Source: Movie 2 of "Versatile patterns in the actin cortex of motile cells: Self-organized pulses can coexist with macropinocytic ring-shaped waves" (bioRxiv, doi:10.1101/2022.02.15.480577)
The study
The authors combine a mathematical model of actin dynamics, in which total actin is conserved, with live-cell imaging of the actin cortex in the social amoeba Dictyostelium discoideum.

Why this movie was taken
Actin waves were already known from cells grown axenically in liquid medium. Here the lab strain AX2 was instead cultured together with bacteria, a condition that enhances pseudopod-driven motility. Giant cells were produced from these cells; the paper describes electric-pulse-induced cell fusion as the way to enlarge cells, so that large intact cortices can be watched independent of boundary effects. The movie is a single fluorescence panel, 282 frames of 512 by 512 pixels, viewing the substrate-attached bottom membrane. Green is taken to report actin in the cortex; the available text does not name the probe. No clock or scale bar is visible in the frames supplied, and the frame interval is not given.

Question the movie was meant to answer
What actin patterns appear in the cortex of a giant cell grown on bacteria, and what are their shape, width, speed and direction of movement?

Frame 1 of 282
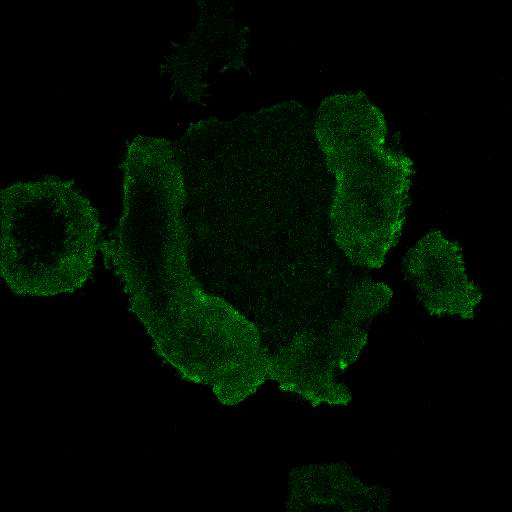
The ventral cortex of a giant Dictyostelium cell is a thin actin network pressed against the substrate, continually assembled and broken down from a shared monomer pool. In other work on this strain, basal waves are patches of active Ras and PIP3, ringed by the activator SCAR/WAVE and by polymerizing actin (PMC5154761), with Arp2/3 dominating the enclosed cortex (PMC2851664); slower inhibition and disassembly probably let such zones travel, and they can push the membrane out when they reach the edge. If total actin is limited, as the study's model assumes, active zones should compete for it. Fusion makes a cortex large enough to show such patterns away from the cell border, and growth on bacteria tests which patterns form in a strongly pseudopod-driven state.

The cortex is already divided into actin-rich and actin-poor territories. A wide central area carries little label, yet a faint rim on one side suggests that it is attached membrane of the same cell rather than empty substrate. Broad actin-rich domains flank it: a long curved one, brighter along its borders than in part of its interior, and more evenly filled ones on the opposite side. Some of these could still be neighbouring cells pressed close. A smaller neighbour holds an actin ring around a depleted centre. A single frame cannot show whether any domain moves, or which way.

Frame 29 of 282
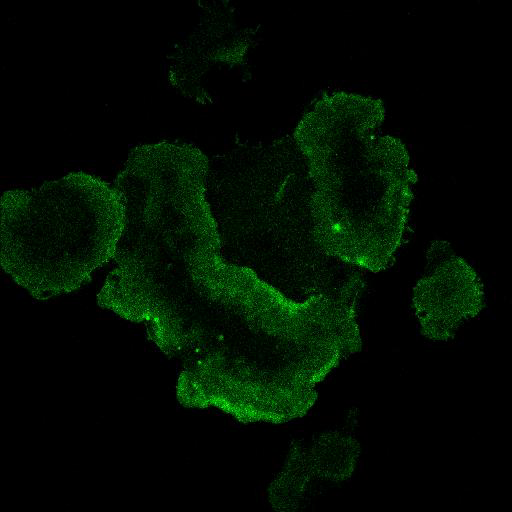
The giant cell's actin domains are travelling, growing at their front and disassembling behind. The long curved domain advances into the actin-poor centre with a sharp, bright inner edge, probably where Arp2/3-driven assembly is fastest. Its depleted core lengthens behind that front, turning a filled patch into a broad band; the lag probably reflects delayed inhibition or filament turnover.

The curved and lower domains first join across a brief bright seam, which then disappears, and only afterwards does the depleted core spread through the merged region. This favours one continuous cortex over two abutting cells, and the meeting fronts did not simply annihilate.

Where actin reaches the lower outer border, the membrane protrudes, while the actin-poor far margin draws inward. The domain on the opposite side also hollows and widens toward the centre, although it could still be a separate cell. Bright puncta gather beside an indented stretch of the outer edge; their identity is uncertain.

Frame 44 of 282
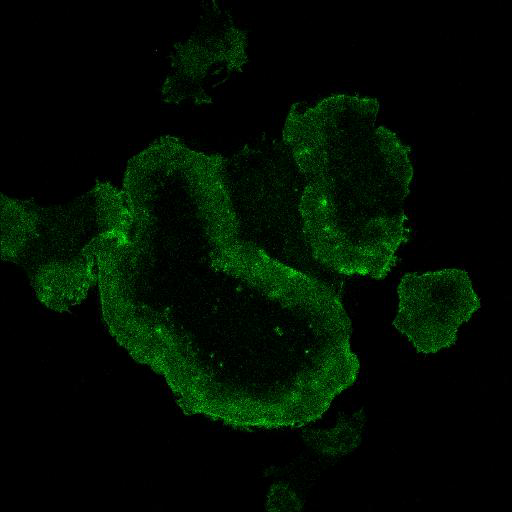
The giant cell's active zone has become a closed belt of actin around a large depleted core. Actin is lost from the inside faster than the outer border advances, so the core grows mainly by disassembly behind the fronts; the belt then stays broad, as expected if each patch of cortex remains active for a limited time before delayed inhibition or turnover clears it.

The belt still pushes into the dim central territory, although its bright leading rim weakens. Along the lower outer side, protrusion fills the earlier indentation into a smooth, convex margin. Puncta are left in the newly cleared core and shift or vanish within a few frames; they may be short-lived endocytic or adhesion-related actin, but this label cannot tell.

The opposite domain also hollows further while advancing toward the centre. The neighbour touching the giant cell loses its continuous ring, keeping separate actin patches as its margin draws in between them, with bright actin at the contact.

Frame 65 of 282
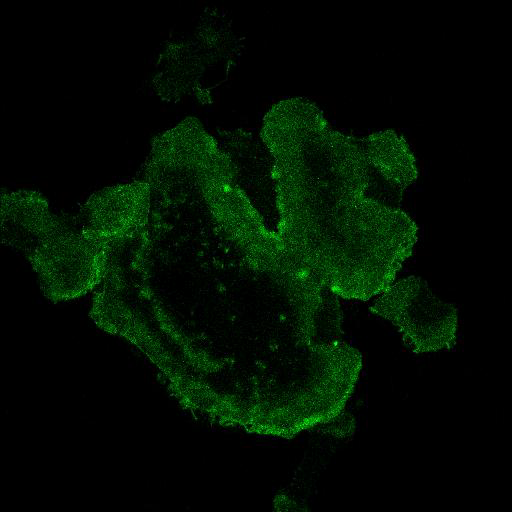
Two active zones of the giant cell have converged across the actin-poor centre and joined. The curved belt and the opposite domain advance toward each other, narrowing the dim cortex between them to a wedge. Where they touch, a bright seam forms, then gives way to continuous actin. A lasting boundary between separate cells should have persisted, so both domains probably share one cortex, although very recent fusion remains possible. As in the earlier merger, the fronts do not annihilate on contact.

The opposite domain has stopped hollowing: actin re-enters its depleted core, partly from a patch spreading from its lower side, suggesting that cleared cortex there has become excitable again.

Along the lower outer side the belt instead turns ragged and splits into a marginal band and a thinner inner band, while more puncta appear in the core. Patchy disassembly or local renucleation could explain this; competition for shared actin may contribute. At the upper outer side the giant cell's margin retreats as the neighbour's actin-rich lobe advances.

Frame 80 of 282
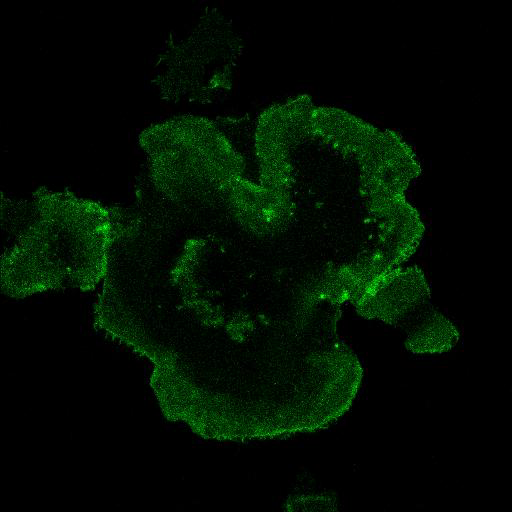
The giant cell's cortex is clearing a second time, and the actin that persists sorts into broad marginal zones and one thin travelling band. The inner band that split from the belt detaches completely and moves inward, across cortex that was cleared earlier, while a depleted gap widens behind it. This displacement suggests a wave re-entering recovered cortex rather than a static remnant. The band then shortens and breaks into patches, perhaps because inhibition is uneven or because larger zones draw on the shared actin.

The opposite domain hollows again, so its refilling was only temporary. Its core joins the belt's core as actin disappears across the former seam, further supporting one continuous cortex. Puncta remain along the retreating inner edge.

The dim wedge keeps closing from its apex, where actin brightens transiently as the flanking fronts converge. Below, active cortex contracts to a broad crescent along the protruding margin. The neighbour's lobe meanwhile withdraws, and the giant cell's adjacent upper margin rounds outward.

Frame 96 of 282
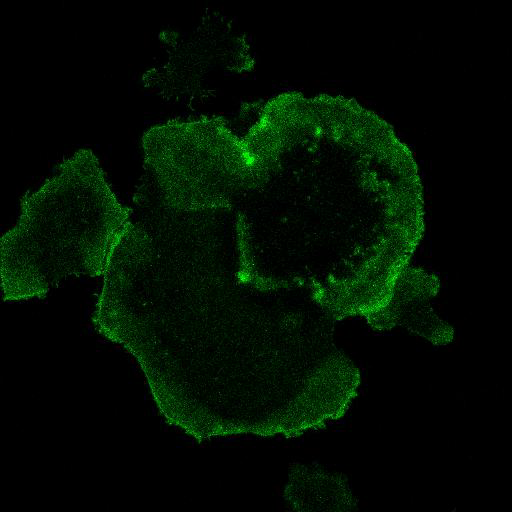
The detached inner band is a travelling wave invading the giant cell's most depleted core. Its fragments rejoin into a thin, angular front whose two arms both move into the core, so its earlier break-up was not the start of extinction. The lower part of the longer arm advances faster than its upper end, straightening the front, while the junction of the arms stays bright.

Actin drops again just behind the wave, leaving a narrow dark strip, and rises to a faint, even level within about ten frames. Recovery therefore follows the wave with a delay rather than being left directly by it, perhaps because the wave adds its own short refractory period. Part of the lower core becomes faint without any bright front crossing it, so cortex can also recover by itself. Short-lived puncta in the core suggest that its membrane remains near the substrate.

The upper domain extends downward and acquires a sharp edge, but actin bridging it to the belt clears from below. Above, the notch becomes shallower with bright actin at its tip, probably from local assembly or contraction. The adjacent lobe rounds outward, whereas the lower crescent thins and dims, consistent with redistribution of limited actin.

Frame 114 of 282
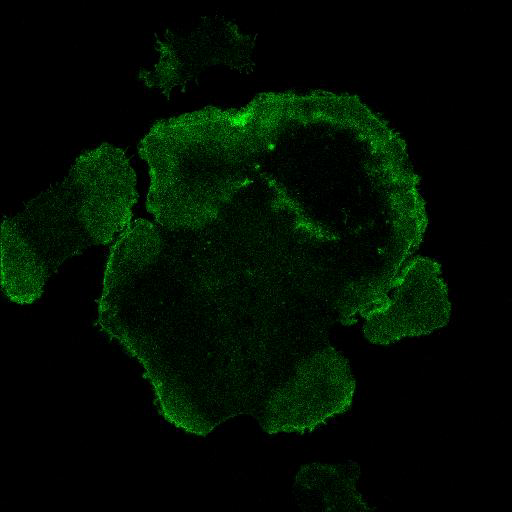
The thin wave is sweeping the giant cell's depleted core, turning near-black cortex into the faint, even state behind it. Its angular corner smooths into an arc, as expected if a front straightens as it travels. Its lower end separates from the belt, yet the free-ended wave keeps advancing toward the opposite side of the belt, so it does not need that connection. By the end it is ragged and patchy, perhaps because excitability ahead is uneven; earlier fragments rejoined, so this need not be extinction.

At the margin, actin loss and retraction go together. The lower crescent divides as its middle loses actin, and that stretch is pulled inward while the actin-rich lobes on either side hold; the right-hand lobe also broadens inward. Conversely, the upper notch is nearly filled as its bright tip moves outward.

The upper domain begins hollowing again, probably another round of delayed inhibition or turnover. The belt's lower end thins and dims where the small neighbour, now compact and actin-filled, presses against it.

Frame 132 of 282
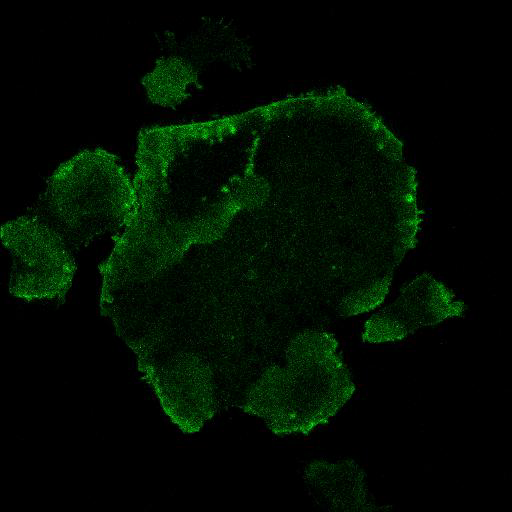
The giant cell's cortex now shows a repeating cycle: faint, even cortex is invaded by a broad actin zone, cleared to near-black behind it, then returned to the faint state. The thin wave breaks into spots and vanishes near the belt, but the old core becomes faint and even, so recovery was completed. Near-black cortex is therefore probably refractory, and faint cortex excitable.

The upper domain fuses with the patch beside it, then hollows into a new near-black core. Its inner side becomes a broad band that keeps extending into faint cortex, with puncta along its trailing edge. A thin actin line then appears from the band's tip to the upper margin, bordering near-black and faint cortex much as the earlier wave did; its motion is not yet visible.

The outer belt thins to fragments, while both lower lobes broaden inward, consistent with shared actin being redistributed. The upper margin straightens largely because the notch's flanks retract, rather than by outward filling alone, probably under cortical tension.

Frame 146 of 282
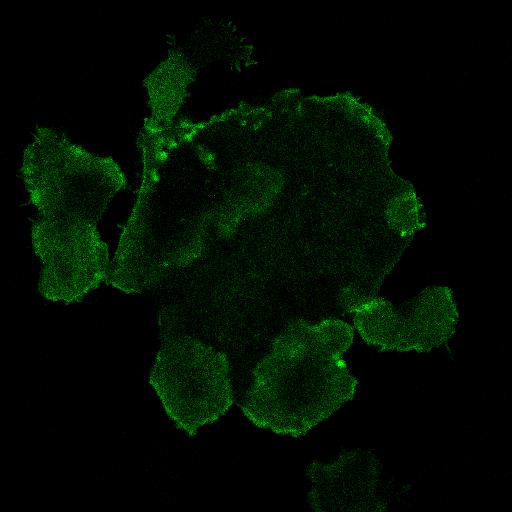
The giant cell's second core repeats the earlier cycle: the thin actin line now proves to be a travelling wave. It loses its link to the band's tip, then drifts steadily into the near-black core while still hanging from the upper margin, shortening to a clump as faint cortex replaces near-black behind it. This supports recovery following a refractory phase.

Meanwhile disassembly spreads outward from that core. The outer zone thins to a narrow rim with bright puncta near the upper corner, while the broad band dims and becomes patchy. Its tip remains the more prominent end, edging into faint cortex, yet a dim strip of actin still joins it to the side margin, so it has not become an independent zone.

Where marginal actin is lost, the edge pulls in, becoming taut beside the departing neighbour and indented around one compact actin patch on the opposite side. The right-hand lower lobe hollows as the left one rounds up, and the two now meet. Above, a small cell extends to touch the giant cell's corner.

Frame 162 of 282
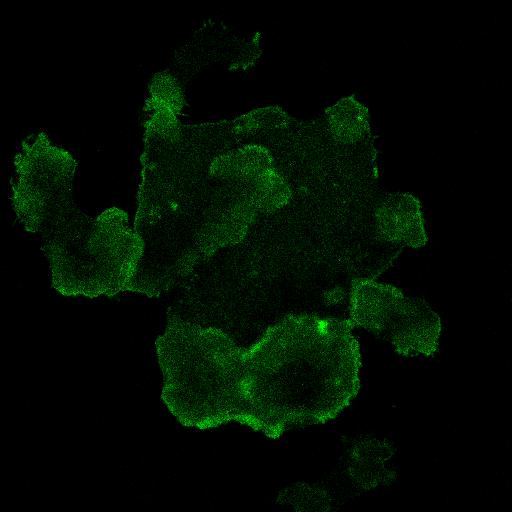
The giant cell's second core completes its recovery, and actin is already re-entering it. The thin wave travels down the side margin with the puncta there, gathers into a short bright front, then almost vanishes, leaving faint, even cortex behind. The surviving inner patch dims briefly, then brightens and spreads into this newly recovered cortex. That supports the view that faint cortex is excitable, although limited actin freed by the vanishing rim may also help.

The two lower lobes repeat the earlier mergers: a bright seam forms at their contact, then largely gives way to a continuous actin bridge, favouring one shared cortex.

Along the upper margin, the continuous rim breaks down into compact patches. The edge between them pulls flat or inward while the patches hold or bulge outward, as if each were a small pseudopod resisting cortical tension.

The departing neighbour returns, pushing an actin-rich lobe against the giant cell. An actin patch also appears beneath the small upper cell, though overlap or fusion cannot be excluded.

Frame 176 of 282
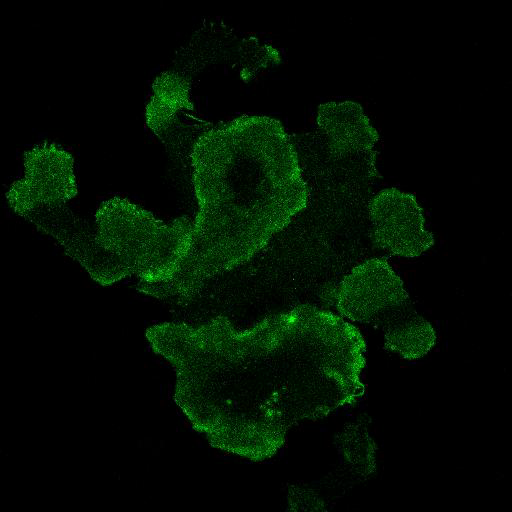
The giant cell's inner patch has grown from an actin focus into a ring, repeating the cycle in cortex that had only just recovered. It spreads until its upper front meets the margin, where the small marginal patch is absorbed and the edge bulges outward. Only then does a near-black core open, close to where the patch had already been active at the start. That placement supports a limited active lifetime, ended by delayed inhibition or turnover.

The merged lower lobes likewise share one enlarging core, as their seam disappears completely. A bright spot at a notch in the lower margin breaks into puncta inside the core, while an actin-rich lobe beside it pushes out. The right margin becomes ruffled and looped.

On the side facing the large neighbour, the giant cell's margin retracts toward the ring and the neighbour's lobe advances into the vacated space, with bright actin at the contact. The small upper cell draws apart, leaving thin strands, probably retraction fibres. Compact patches still hold the opposite corners.

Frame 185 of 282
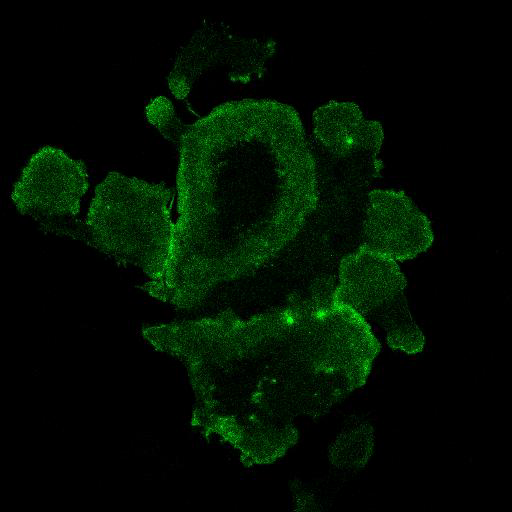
The giant cell's ring is maturing into a broad, nearly even belt, as the first active zone did. On the side facing faint central cortex, its near-black core widens at about the pace of the outer front, so the belt keeps a nearly constant width: each patch of cortex seems to stay active for a limited time after the front arrives. The outer front also pushes the upper margin outward. The sharp outer front and ragged inner edge fit ordered assembly followed by less synchronized clearance.

Where the belt reaches the side facing the large neighbour, the giant cell's margin pushes out and straightens. A gap with thin strands opens at the upper contact, while actin stays bright along the lower contact.

The lower core is partly refilled from the right, where the ruffled margin brightens, then smooths and bulges outward. The opposite margin retracts into a jagged, actin-bright clump, perhaps from contraction.

The small upper cell's apparent lobe divides at a narrowing neck. The lower part stays joined to the giant cell's corner by faint cortex, so it was probably the giant cell's own protrusion, not part of the small cell.

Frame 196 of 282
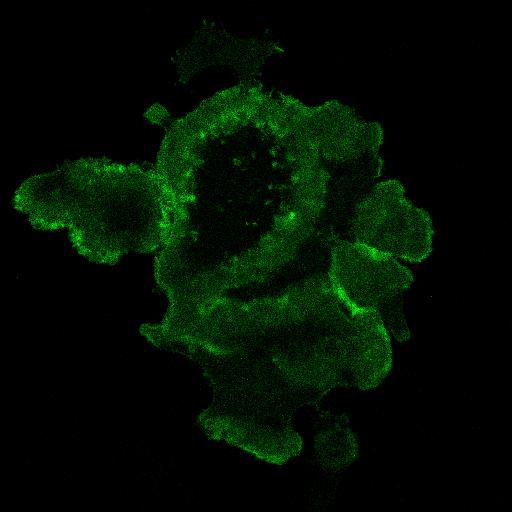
The giant cell's belt is still spreading outward at nearly constant width, its core clearing behind it and leaving short-lived puncta along the ragged inner edge. Its outer front meets the actin-rich lobe at the upper right corner and merges with it, then joins the lower band from the left, closing the dim wedge to a slit; again the fronts do not annihilate. The upper margin pushes out until it touches the small cell above.

The lower core recovers in step. Its near-black part shrinks from the right, and some puncta briefly line up as a short, bright front between near-black and faint cortex, resembling the thin waves, although it breaks up before clear travel can be established. The whole core then turns faint and even, and a rounded actin zone enters from the right, consistent with recovered excitability.

The large neighbour's two lobes meet at a bright seam, which soon dissolves, and the joined cortex hollows. Its contact with the giant cell instead stays bright throughout, as expected of a true cell boundary. Similarly persistent seams around the lower right lobes mean that these could be separate cells. The actin-poor side margins draw inward, while the lower crescent persists.

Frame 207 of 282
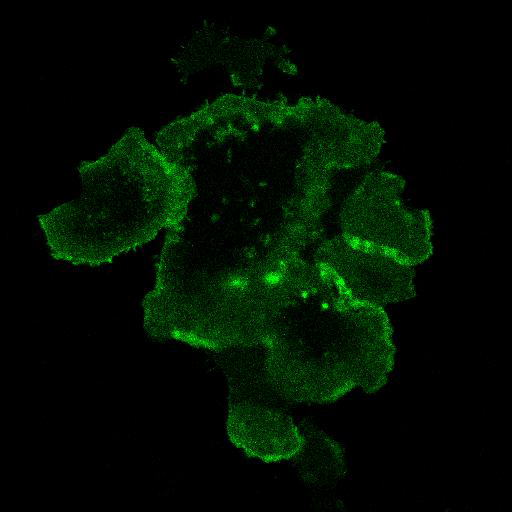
The giant cell's belt has entered its clearing phase. Disassembly overtakes the arm facing the large neighbour and the near-black core reaches almost to that margin, while the opposite arm becomes thinner and more ragged. As cortical actin is lost, the adjacent margin yields inward and the upper margin flattens and retracts from the small cell above. The large neighbour pushes its actin-rich side into this indentation while its far side draws in, so it looks polarized toward the giant cell, although overlap at the contact hides whose actin is brightest.

The slit between belt and lower band closes. Two bright patches remain along the junction instead of a seam, perhaps local assembly bursts where the fronts met. Below, the rounded zone spreads to the lower margin, pushing it out, and then hollows, leaving puncta: recovered cortex has completed another activation.

A dark gap persists along one seam of the right-hand lobes, changing shape from frame to frame, and the other seam stays bright, strengthening the case for separate cells. The lower crescent compacts into a rounded lobe.

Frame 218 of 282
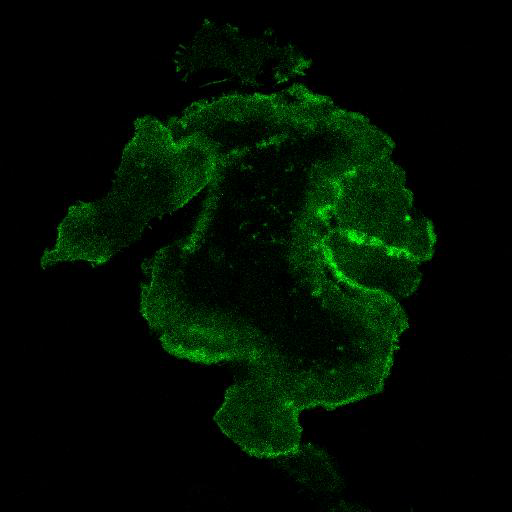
The giant cell's two depleted cores have become one, leaving actin mainly in a broad belt around the margin. The bright patches at the former slit fade first, so they were short-lived; then the whole bridge of actin disassembles, with no seam left behind. This supports one shared cortex and clearing of the merged zone after a limited active period.

As the core clears, actin persists or grows at the margins. The lower left lobe bulges outward, and the lower crescent's lobe widens as actin fills its faint neck, consistent with redistribution of the shared pool. The right arm spreads until it closes the gap beside the right-hand lobes; bright, broken contacts remain, as between separate cells.

The large neighbour presses in, then elongates and partly peels away, its own core refilling. The giant cell's indented margin gains a thin actin band there, perhaps renewed assembly or contractile cortex. Near the upper margin, a thin actin line now separates from the belt; its motion is not yet established.

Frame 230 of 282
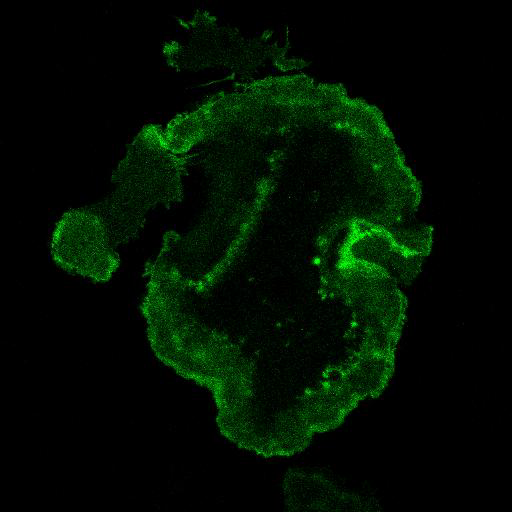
The giant cell launches another thin wave, this time from the margin the neighbour has just left. The marginal band detaches and advances into the near-black core as a nearly straight, free-ended front. Actin behind it first falls back to near-black; only near the end does the strip between wave and margin turn faint and even, almost all at once. Recovery again trails the wave rather than coinciding with it. The line near the upper margin noted earlier dissolved early, so it was not this wave.

The upper right-hand lobe's inner seam breaks into spots and vanishes, leaving cortex continuous with the belt. I would therefore withdraw the claim that this lobe was a separate cell, unless it has just fused. The lower lobe shrinks within a persistently bright arch, so it still looks separate, although a cleft is possible.

As the core enters the lower crescent, its flanking notches widen and become shallower. Puncta and a small ring, perhaps an endocytic cup, mark the clearing edge. The large neighbour withdraws, trailing probable retraction fibres, while actin concentrates in its far lobe: its apparent polarity toward the giant cell has reversed.

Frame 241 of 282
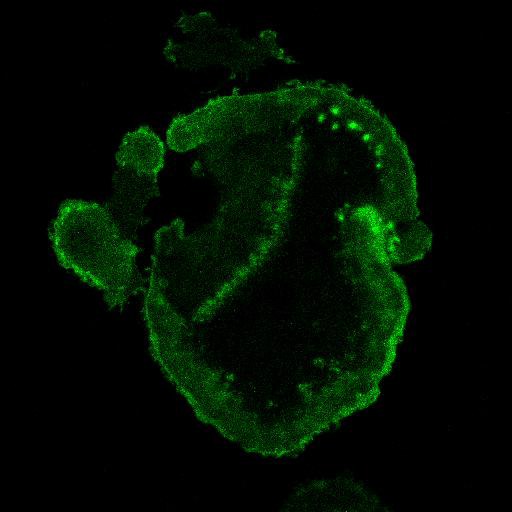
The giant cell's thin wave lengthens as it travels, now spanning most of the core. Its lower end advances along the belt and its upper end extends toward the upper arm, while the front bows and becomes ragged. Faint, even cortex again follows near-black, so recovery continues without much actin accumulating.

At the same time the core clears deeper into the lower crescent, and the flanking notches fill until belt and crescent form one smooth horseshoe. Continued assembly along the margin probably pushes these stretches out. Larger, brighter puncta are left in a row along the clearing edge of the upper arm, outlasting the surrounding actin. By contrast, the actin-poor margin behind the wave pulls inward, deepening its bay.

On the opposite side, the bright arch closes as belt actin takes over its interior, leaving a small rounded body outside. This fits a separate cell being squeezed out, though a pinched lobe remains possible.

The large neighbour now splits its actin between two lobes joined by a dim bridge; the lower hollows and extends back to touch the giant cell.

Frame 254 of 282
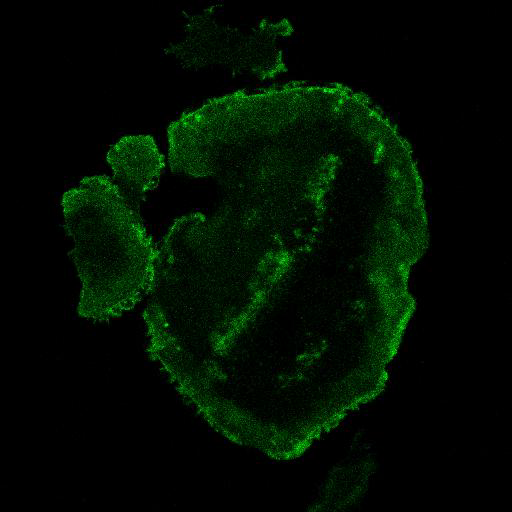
The giant cell's thin wave breaks at its bend, yet both pieces keep moving into the near-black core. The lower segment stays straight and thickens, while the upper shortens and turns ragged, with only puncta between them. Neither needs the other or the belt to travel, so propagation is probably controlled locally. Faint, even cortex still follows both segments. A flickering actin cluster now stands isolated in the core ahead, perhaps repeated local assembly.

On the opposite side, the bright contact around the small rounded body dissolves and its cortex becomes continuous with the belt, leaving a shallow notch. I would therefore withdraw the idea of a separate cell being squeezed out: it was probably a pinched lobe, unless it has just fused. The puncta along the upper arm mostly fade, so they were only slower to turn over.

The bay behind the wave narrows as the upper arm's tip spreads downward and a thin actin-rich lip extends below. The large neighbour's lobes draw together, and its actin-edged side presses against the giant cell.

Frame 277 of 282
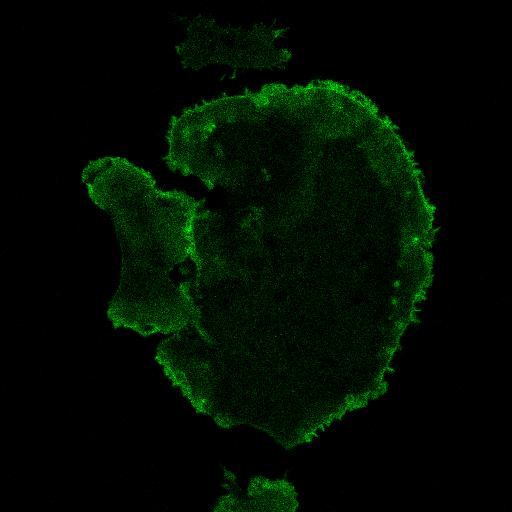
The giant cell completes recovery of its large core, and a second front helps. The isolated cluster stretches into a short thin band roughly parallel to the main wave; its lower part vanishes, and the remainder comes to lie across the lower border of the shrinking near-black area, so main wave and band enclose it between them. The lowest part of the core turns faint without the main wave crossing it. Faint cortex therefore need not be produced by that wave; the wave may instead mark the edge of cortex that is still recovering.

Both main segments keep moving toward the opposite arm, but break into clumps and then puncta before dying out beside it, as earlier thin waves did. A dim actin patch persists in recovered cortex near the bay, perhaps early renucleation.

The belt keeps disassembling. Its opposite arm thins to a rim, briefly lined with bright puncta, and a new near-black area opens inside the upper arm. At the lower margin actin disappears from one stretch, which is pulled inward while its actin-rich flanks hold.

The large neighbour's two lobes broaden into one body that pushes deep into the giant cell's actin-poor side, narrowing the bay to a slit. Actin stays bright along the contact, which partly encloses a dark gap.

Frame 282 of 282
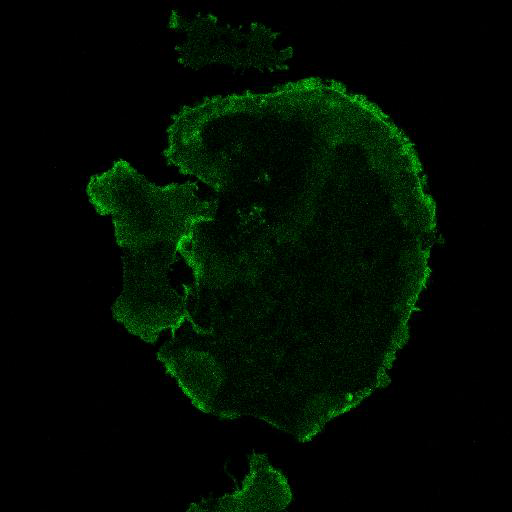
The giant cell starts another round of activation in recovered cortex. In its lower lobe, beside the large neighbour, an actin zone grows inward from the margin and acquires a rounded, sharp front against the faint cortex. A dimmer zone appears inside the lower margin on the opposite side. This again suggests that faint cortex is excitable, and actin released by the thinning rim may help. The dim patch near the bay instead stays small and breaks into puncta, so my suggestion of renucleation there is not supported.

In the upper arm, disassembly continues and the near-black core extends toward the tip, leaving a narrower band.

The large neighbour extends a blunt protrusion that nearly closes the bay and touches the upper arm. Its actin separates again into two lobes across a dim middle. The contact stays bright but now encloses several small gaps, as expected between separate cells pushing together.

